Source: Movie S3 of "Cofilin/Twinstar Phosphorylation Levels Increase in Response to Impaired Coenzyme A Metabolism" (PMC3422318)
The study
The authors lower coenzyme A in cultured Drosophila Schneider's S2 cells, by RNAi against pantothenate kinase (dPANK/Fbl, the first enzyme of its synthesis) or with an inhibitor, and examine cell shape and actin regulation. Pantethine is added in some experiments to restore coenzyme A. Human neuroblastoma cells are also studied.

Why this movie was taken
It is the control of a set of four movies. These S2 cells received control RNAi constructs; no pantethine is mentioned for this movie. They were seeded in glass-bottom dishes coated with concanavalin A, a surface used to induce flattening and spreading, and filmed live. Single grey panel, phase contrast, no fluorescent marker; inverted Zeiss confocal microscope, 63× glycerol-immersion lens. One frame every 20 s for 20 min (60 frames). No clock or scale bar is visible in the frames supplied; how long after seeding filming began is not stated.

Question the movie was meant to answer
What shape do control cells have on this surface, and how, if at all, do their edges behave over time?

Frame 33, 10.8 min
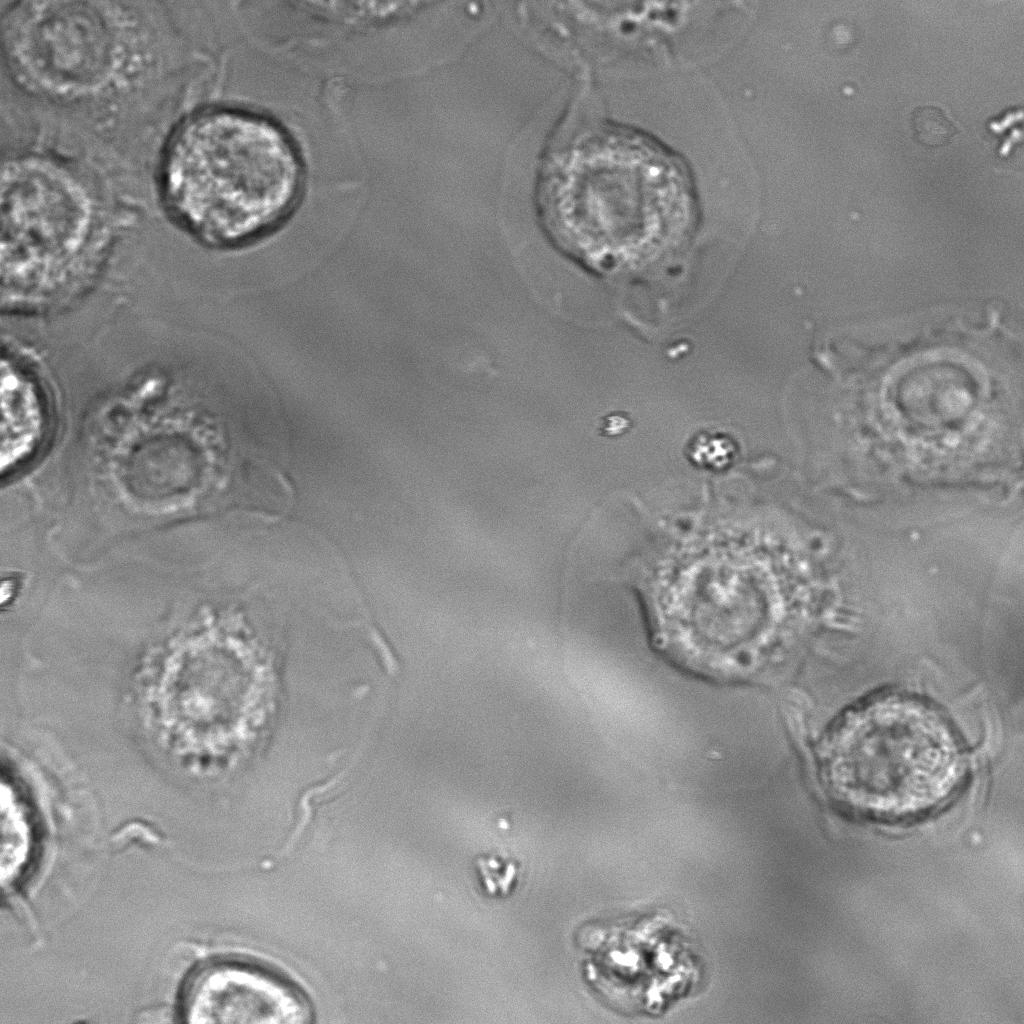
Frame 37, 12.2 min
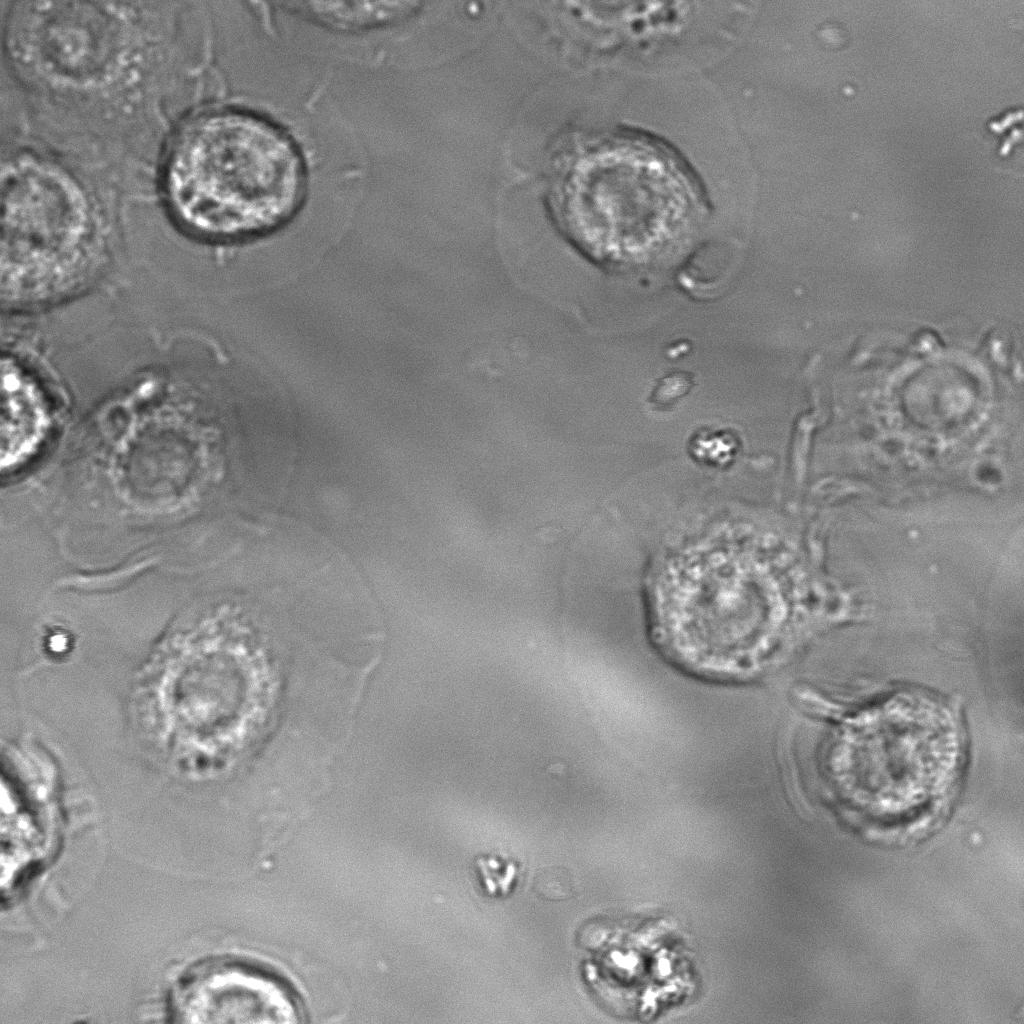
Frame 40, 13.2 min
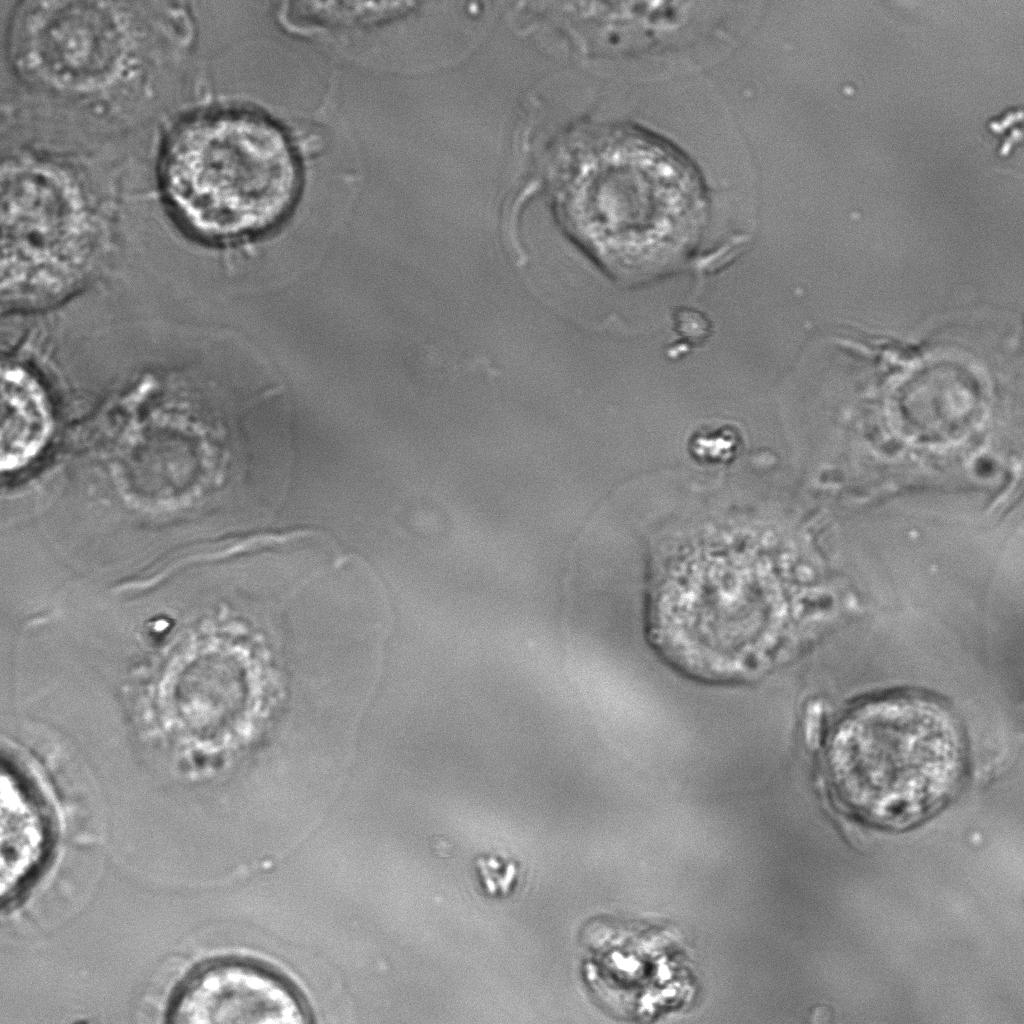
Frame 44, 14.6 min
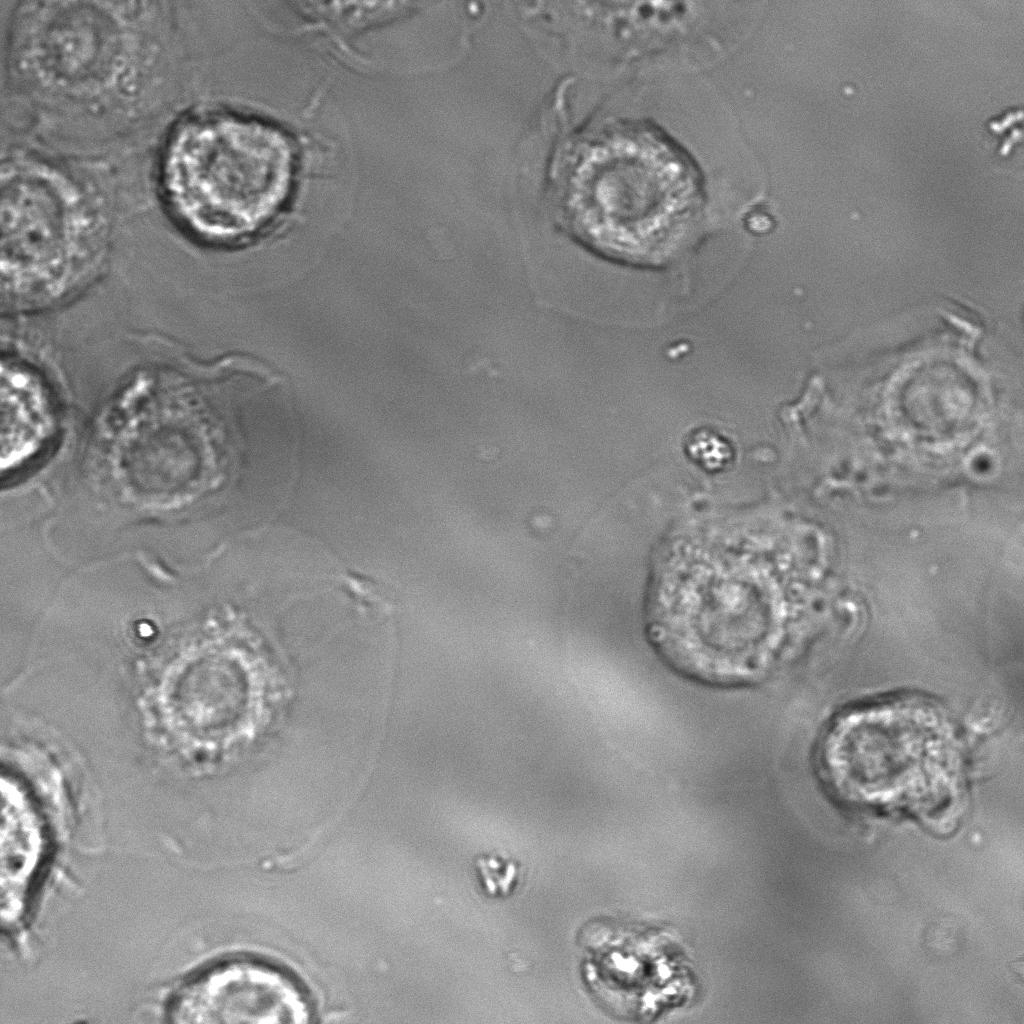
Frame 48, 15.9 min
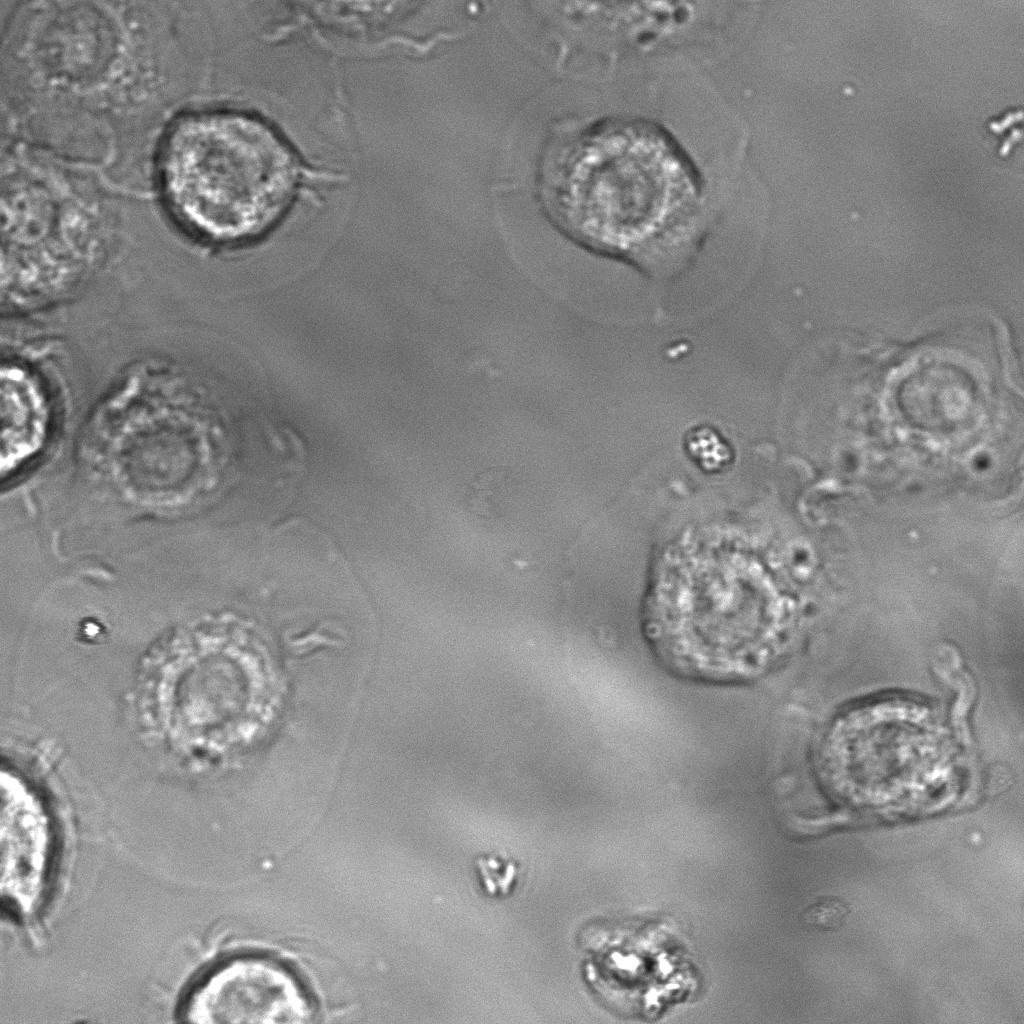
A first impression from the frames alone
Two neighbouring cells become pointed toward each other, then separate. Seen: at about 12.2-13.2 min the thick cell's steep rim is drawn to a point facing its neighbour, and the neighbour's granular organelle zone tapers toward the same spot, with a dark junction-like dot between them. By 14.2-15.3 min both are rounder. The two deformations coincide, unlike the single-cell points already noted. Inference: a transient adhesion or tether carries tension between the two cells, deep enough to shift organelles while the spread lamella stays. Alternative: overlapping spikes in projection, or one cell protruding over the other.

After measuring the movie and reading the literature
Brief bridge between two cells, pulling not shown
For about a minute and a half a dark strand appears to join two neighbouring fly cells, one of which leans and points toward the other, but the movements of the second cell are wrongly timed for a pull through the strand, and nothing is seen to spring back when it goes.

The tests that would prove a tether, two membrane labels and a laser cut, cannot be run here. The two that can, pull as the strand forms and recoil as it breaks, did not support it in the single event (n=1 pair).

The first reader saw two neighbouring S2 cells become pointed toward each other at 12-13 min, then relax. Part of this is real. The field does not drift. In frames 37-40 a dark oblique line links the thick cell to the thick zone of its neighbour; at frame 41 it is a loop, by 42-43 fragments. It is the darkest thing in that gap in 60 frames. The thick cell moves about 10 px toward the neighbour, but its flanks advance too, so the point adds only a few pixels. The neighbour's taper is seen by eye only; an automatic trace failed.

As the strand forms, frames 34-38, the neighbour's near granules, vesicle and nucleus move 0.7 px or less toward the thick cell. Natural movement limits detection to about 3-4 px, so a weak pull would be missed. After the strand breaks the thick cell is more pointed, not less, at frames 43-45.

Some measurements speak the other way. Just before the strand, frames 31-35, the neighbour's nucleus moved 5.9 px toward the thick cell, more than in any of 36 windows away from the event. But the far side moved as much as the near side, no strand was visible yet, and the nucleus moved back 3.3 px while the strand was present. The vesicle approached after the break. This is whole-cell wandering or an unseen earlier contact; it does not fit a pull through the visible strand.

Pointing is ordinary. The same cell pointed at the same neighbour at frames 9-10, with a peg at 7-8. It exceeds 5 px toward this neighbour in 3 of 60 frames; a second thick cell does so in 6.8% of single directions. By eye, two other close pairs here, one of three pairs in S4 and a cluster in S2 show strands; CoA-deficient S1 shows none in three pairs.

I conclude that the cells came close and a ruffle or spike probably spanned the gap for one to two minutes (65%). Touching is plausible; force, and which cell owns the strand, are untested. The passages and Figure 1 of the source paper treat single-cell lamella only. The nearest opened paper is the hemocyte collision study, PMC4398973, whose defining joint recoil is missing here.

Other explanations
1. Transient adhesion with shared tension (about 20%). For: line joining both edges with a dark spot; unusually large movement of the neighbour toward the thick cell at f31-35; precedent in hemocytes (PMC4398973). Against: that movement precedes the visible strand, involves the far side as much as the near side, and reverses while the strand is present; no excess stretch of near over far granules (f36-40: 1.7 px, reached in 36% of other windows); the thick cell is most pointed after the break. An invisible earlier contact, or a tension moving organelles under 3-4 px, is not excluded.
2. Projection without contact (about 10%): structures at different heights or overlapping phase fringes. For: strong halo and dark rim of the thick cell approach the neighbour. Against: oblique line, spot and loop are not concentric fringes.
3. Pushing (about 5%). For: vesicle steps correlate with tip steps in the same sense, r=0.37, beyond all 54 circular shifts; nucleus moves away at f36-40. Against: left granules r=0.19, p=0.22; flow smoothing near the moving rim may contaminate the vesicle value.
Drift and repeated frames are excluded; focus was not measured separately.

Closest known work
PMC4398973 (opened, passages read): colliding Drosophila hemocytes form a transient adhesion and an actin fibre joining both lamellae; tension rises and both recoil on separation. Same: a brief line and a spot between two fly cells (S2 cells being hemocyte-like is established knowledge). Differs: migrating cells in vivo, labelled actin and zyxin, laser cuts, measured synchronous recoil; here no label, no recoil, no correctly timed pull. Left as new: only that something similar-looking occurs between thick zones of S2 cells on concanavalin A, n=1.
PMC4761371 (abstract only): review of contact inhibition.
PMC12000455 and other cytoneme papers (abstracts only): thin signalling protrusions between cells.
PMC6602326 (abstract only): lamellipodial dynamics in S2R+ cells.

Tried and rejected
Texture variance in the gap: no distinct event. Darkest-column trace of the neighbour's outline: jumped between structures. Outer dark-rim radius: unstable. First two comparison-cell rim metrics: badly centred, replaced by a path tracker checked by overlay. My first wording, that the neighbour's contents do not move, was too wide and is withdrawn: they move, but at the wrong time for a pull through the visible strand. Pixel size not established; lengths are in pixels.

